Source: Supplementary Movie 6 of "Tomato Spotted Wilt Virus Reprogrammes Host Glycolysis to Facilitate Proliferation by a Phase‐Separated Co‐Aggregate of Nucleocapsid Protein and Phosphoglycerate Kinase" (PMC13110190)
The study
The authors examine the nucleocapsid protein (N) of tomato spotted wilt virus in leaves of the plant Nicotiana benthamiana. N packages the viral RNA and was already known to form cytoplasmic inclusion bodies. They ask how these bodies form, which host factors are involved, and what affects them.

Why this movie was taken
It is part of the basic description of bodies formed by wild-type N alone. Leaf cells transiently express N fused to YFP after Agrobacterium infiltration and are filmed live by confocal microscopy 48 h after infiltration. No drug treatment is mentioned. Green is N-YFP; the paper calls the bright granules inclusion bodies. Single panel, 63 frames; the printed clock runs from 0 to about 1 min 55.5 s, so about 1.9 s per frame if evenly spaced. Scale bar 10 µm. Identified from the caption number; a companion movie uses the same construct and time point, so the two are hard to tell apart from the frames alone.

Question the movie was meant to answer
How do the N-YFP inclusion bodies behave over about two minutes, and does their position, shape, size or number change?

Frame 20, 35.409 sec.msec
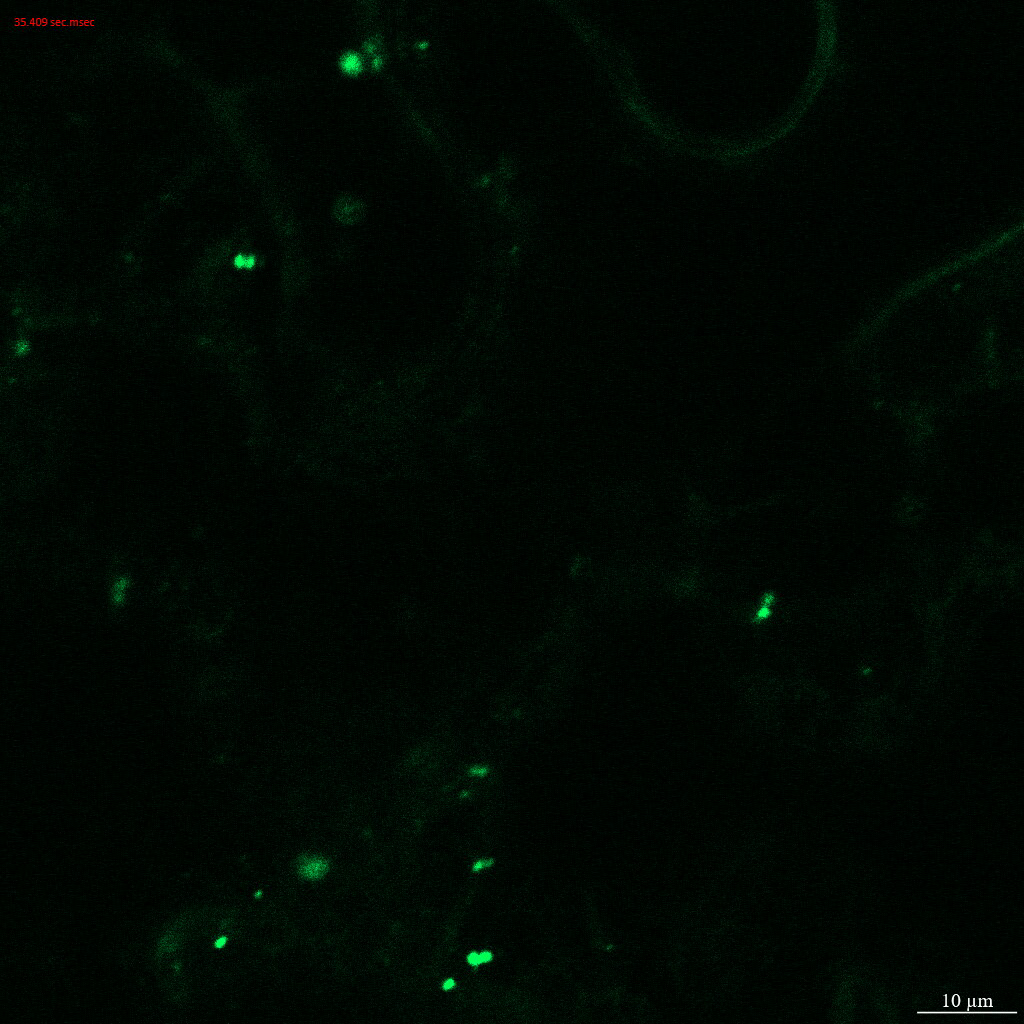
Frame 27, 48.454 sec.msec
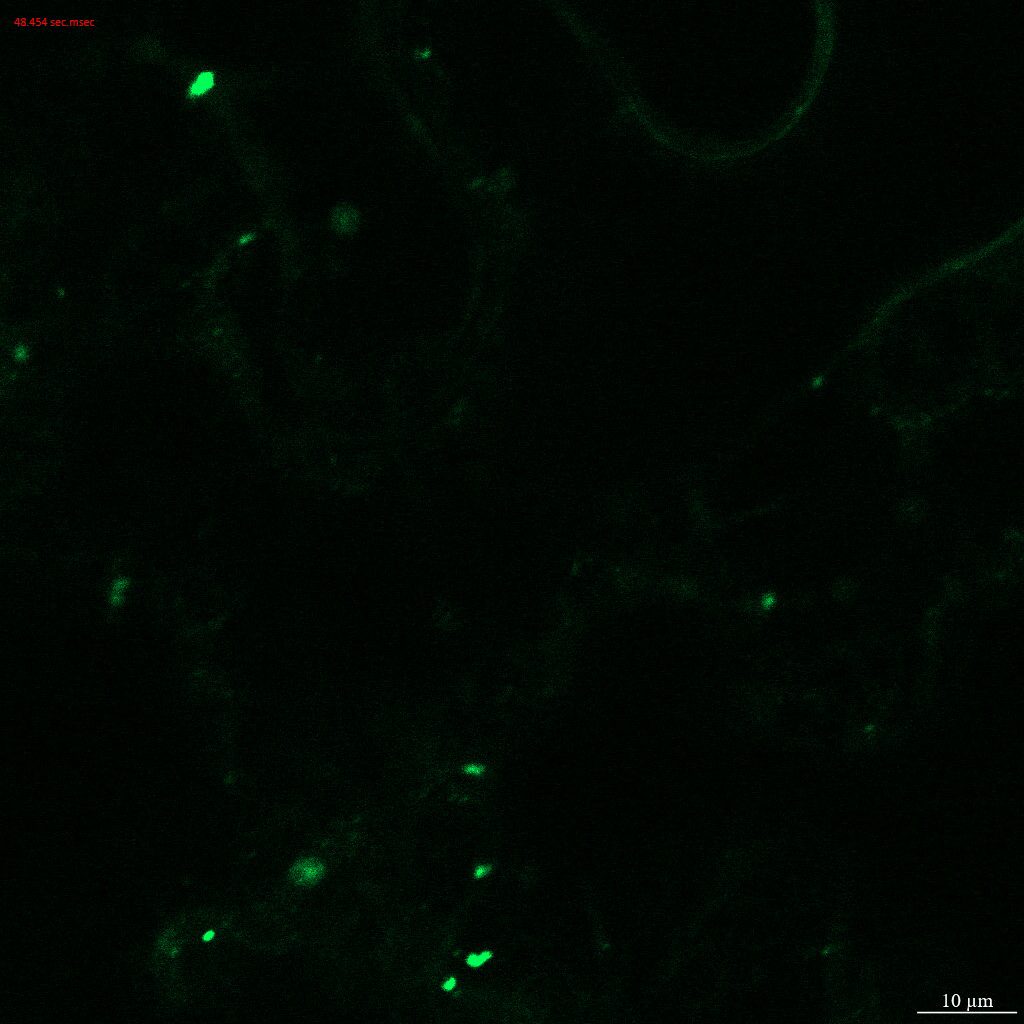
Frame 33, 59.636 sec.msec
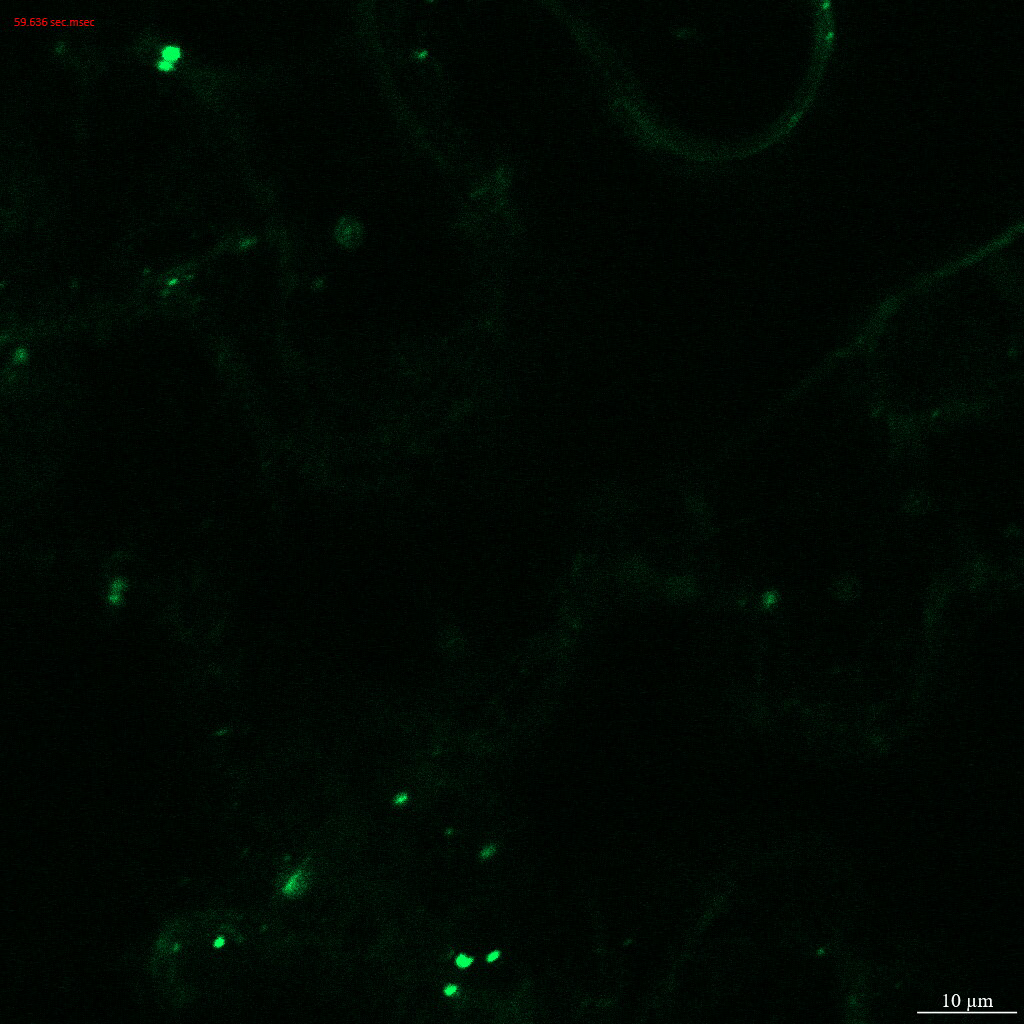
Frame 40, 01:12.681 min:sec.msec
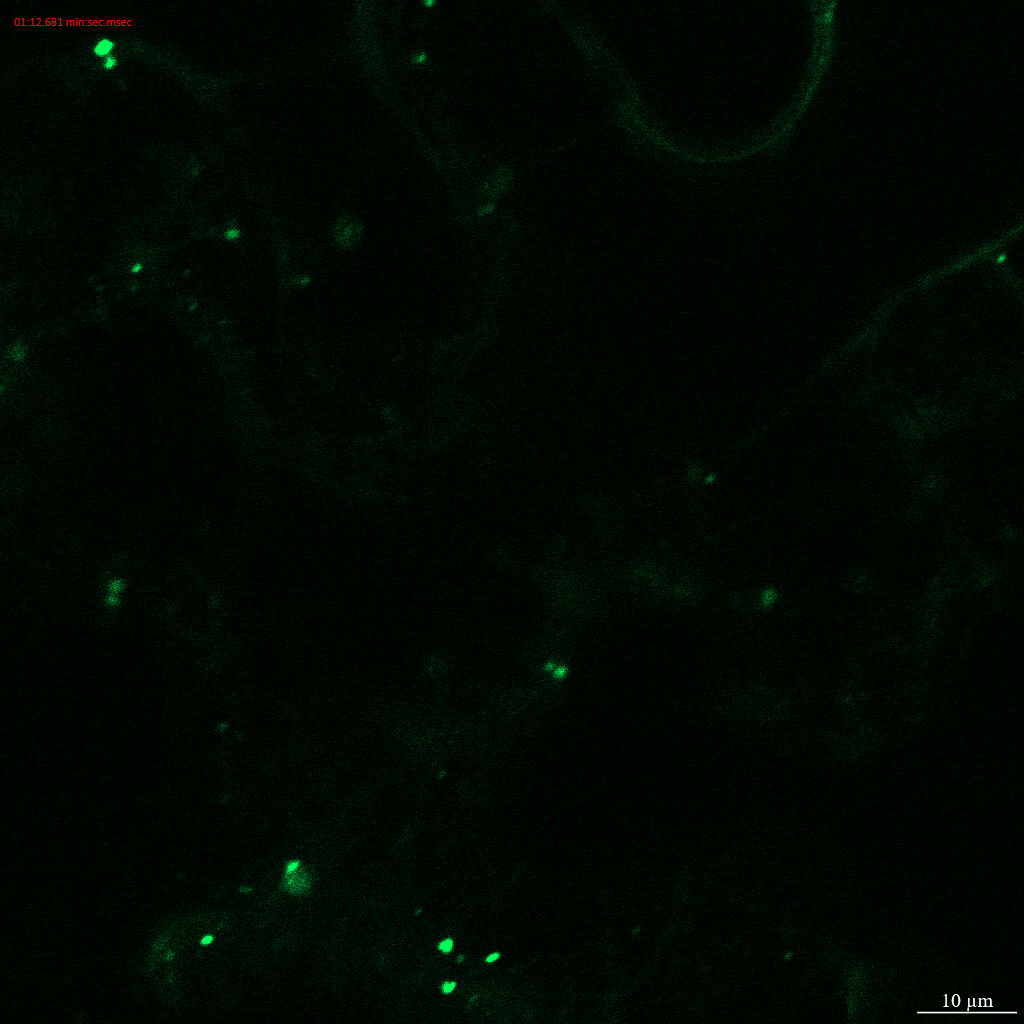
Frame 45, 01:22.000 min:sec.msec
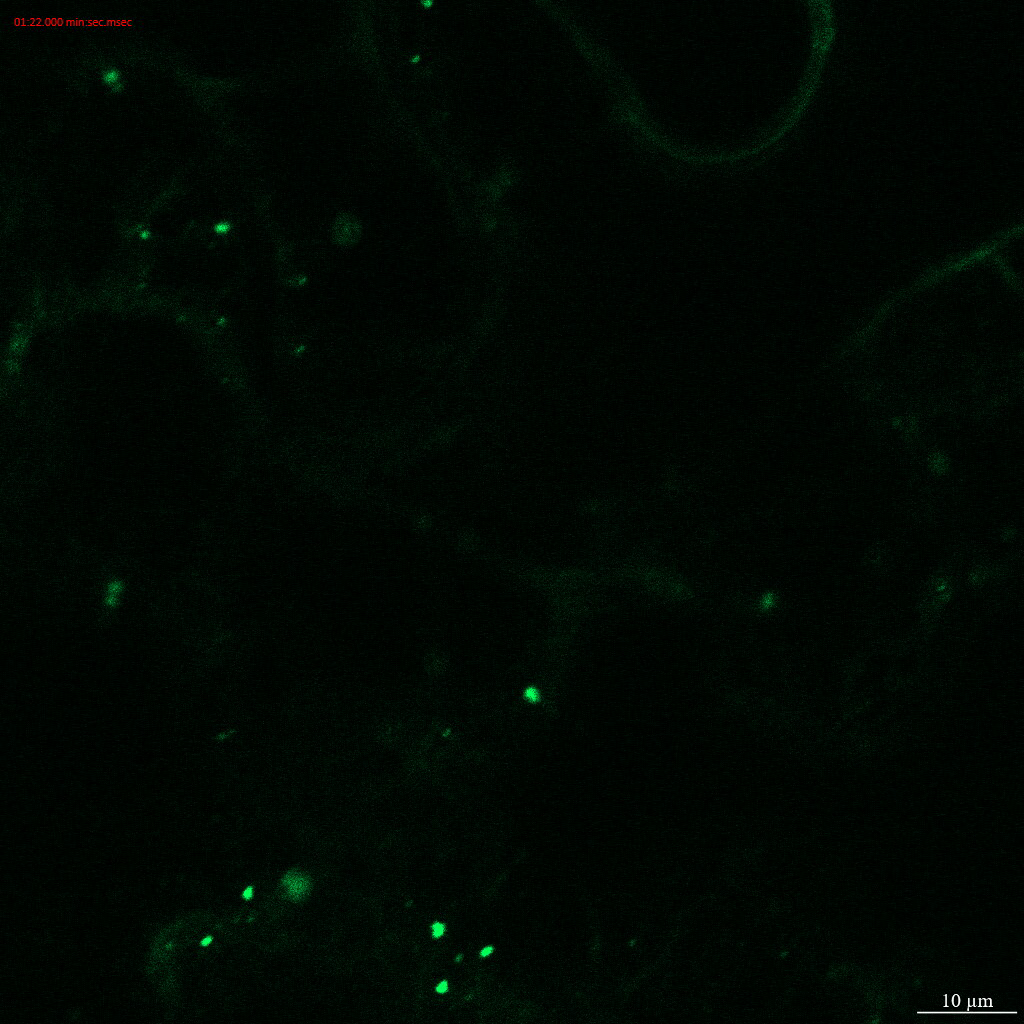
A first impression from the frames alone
An N-YFP body necks, thins to a bridge and separates unequally; the parts never rejoin. Seen: a compact oval holds for about 25 s, lengthens, keeps a waist for roughly 25 s, then parts between about 54 and 58 s. The smaller part stays put while the larger moves off in steps. Established knowledge: a small low-tension or viscoelastic droplet can be drawn apart if pulling outpaces relaxation, while a stiff aggregate would more likely snap without a long neck. Inference: one end was held while streaming or a motor pulled the other, so transport could multiply inclusion bodies. Background and notes describe formation and movement, not mechanical division. Two adhering bodies turning and releasing remain a serious alternative because the signal is saturated.

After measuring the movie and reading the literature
A viral protein body appears to split unequally
One bright body of viral nucleocapsid protein lengthens, keeps a shallow waist for about 20 seconds and separates into a large and a small part, an event the paper itself shows as its example of fission; but in the companion movie two separate bodies seem to merge and then part in nearly the same way, so division of a single body is not shown.

Whether one body divided or two came apart is not settled: no test able to decide can be run on these clipped, single-plane movies.

Tomato spotted wilt virus N-YFP gathers into bright bodies that drift and jump through the thin cytoplasm of leaf epidermal cells. The first reader saw one of them lengthen, neck and part, and for that one body the pixels agree. A compact oval of about 2.2 x 1.5 µm lasts 14 frames, shifts 1.8 µm as it begins to lengthen, holds a waist for about 22 s, and separates between frames 29 and 32 (54-58 s) into parts of about 170 and 95 px². The waist is shallow, and the thin bridge is a faint strand in one or two frames. The small part is nearly still for about 40 s, then moves too.

The authors already show this. The movie caption says fission, and Figure 7d shows this body at 11.2, 31.7, about 54 and 61.5 s. What the reader added is a mechanism, one end held and the other pulled; nothing here tests it, though the paper cites actin-based movement of N bodies.

The companion 'fusion' movie gives one control event. Two separate bodies come together, look like one near-round body for frames 47-52, lengthen at frame 54, and are apart at frame 55. Had filming started at frame 47, this would have looked like fission. It is the event of Figure 7c, whose last panel, 87.6 s, precedes the parting at about 100.6 s. One other pair in the main movie also reads as a single oval between two-lobed views, though its sizes were not conserved.

Measurements went both ways. One ellipse fits the compact oval better in 14 of 14 frames, two fixed lobes fit better in 15 of 15 waisted frames. The same fit has no power on the known pair when compact, and in S5 frames 53-54 it prefers one ellipse, so brief true coalescence followed by true fission is possible there as well.

I put adhesion and release of two bodies at about 0.5 and division of one at about 0.43. Seen: lengthening, waist, unequal separation, conserved projected area. Untested: prior unity of the body, force, material state. The residue is a narrow caution: the paper's single plotted N-YFP fusion example comes apart seconds after the last panel, so these single events are weak evidence for how the material behaves.

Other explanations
1. True fission of one viscoelastic body drawn apart by unequal transport (first reader; fission is also the authors' label), about 0.43. For: compact high-solidity oval for 26 s, better fitted by one ellipse in 14 of 14 frames; conserved area; waist 10.75 to 7.75 px; faint strand at frames 30-31; onset coinciding with a 1.8 µm shift; partial FRAP recovery of N-YFP bodies in Fig. 7f. Against: S5 control event, clipped core, single plane, shallow waist. 
2. Bodies overlapping in depth without adhesion, about 0.06. For: large focus changes of other bodies (frames 20-24). Against: about 50 s of common travel and area conserved rather than rising on separation. 
3. Repeated frames, drift or bleaching, about 0.01. Frame differences are even and mean background falls only from 8.1 to 7.5.

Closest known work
Nearest: PMC13110190 (source; passages, Figs 1 and 7, supplement passages opened). Same event, reported as fission. Left over: frame-by-frame shape numbers and the observation that its plotted fusion example in S5 later parts. 
PMC8887900 (opened, passages): BYSMV P granules in plant cells traffic with ER/actin and fuse, and latrunculin B reduces trafficking; in the passages returned fission appears only in a citation to work on P-bodies. 
PMC12451621 (opened, passages): TSWV N aggregates increasingly over days; no splitting in the passages read. 
PMC10088059 (title and opening only): ER contact sites regulate dynamics of membraneless organelles; different granules and mechanism. 
PMC3359327 (abstract only): 'kiss and run' in mitochondria; resembles the S5 sequence but in a membrane-bound organelle. 
Feng et al. 2013 was not opened.

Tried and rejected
One ellipse against two fixed lobes as a test of whether the compact oval was already double: came out for one ellipse in 14 of 14 compact frames, but had no power on a known pair in S5, so it was not used to decide. Conserved projected area as proof of fission: rejected, since side-by-side bodies also conserve it. Integrated intensity: unusable because cores are clipped. Duplicate frames, drift, bleaching: none found that matter. Automatic tracking of the small part jumped to the large one at frame 31, so it was retracked. BiFC Movie S2: in the regions enlarged, a body met its neighbour (frames 124-138) and no clear split was seen.

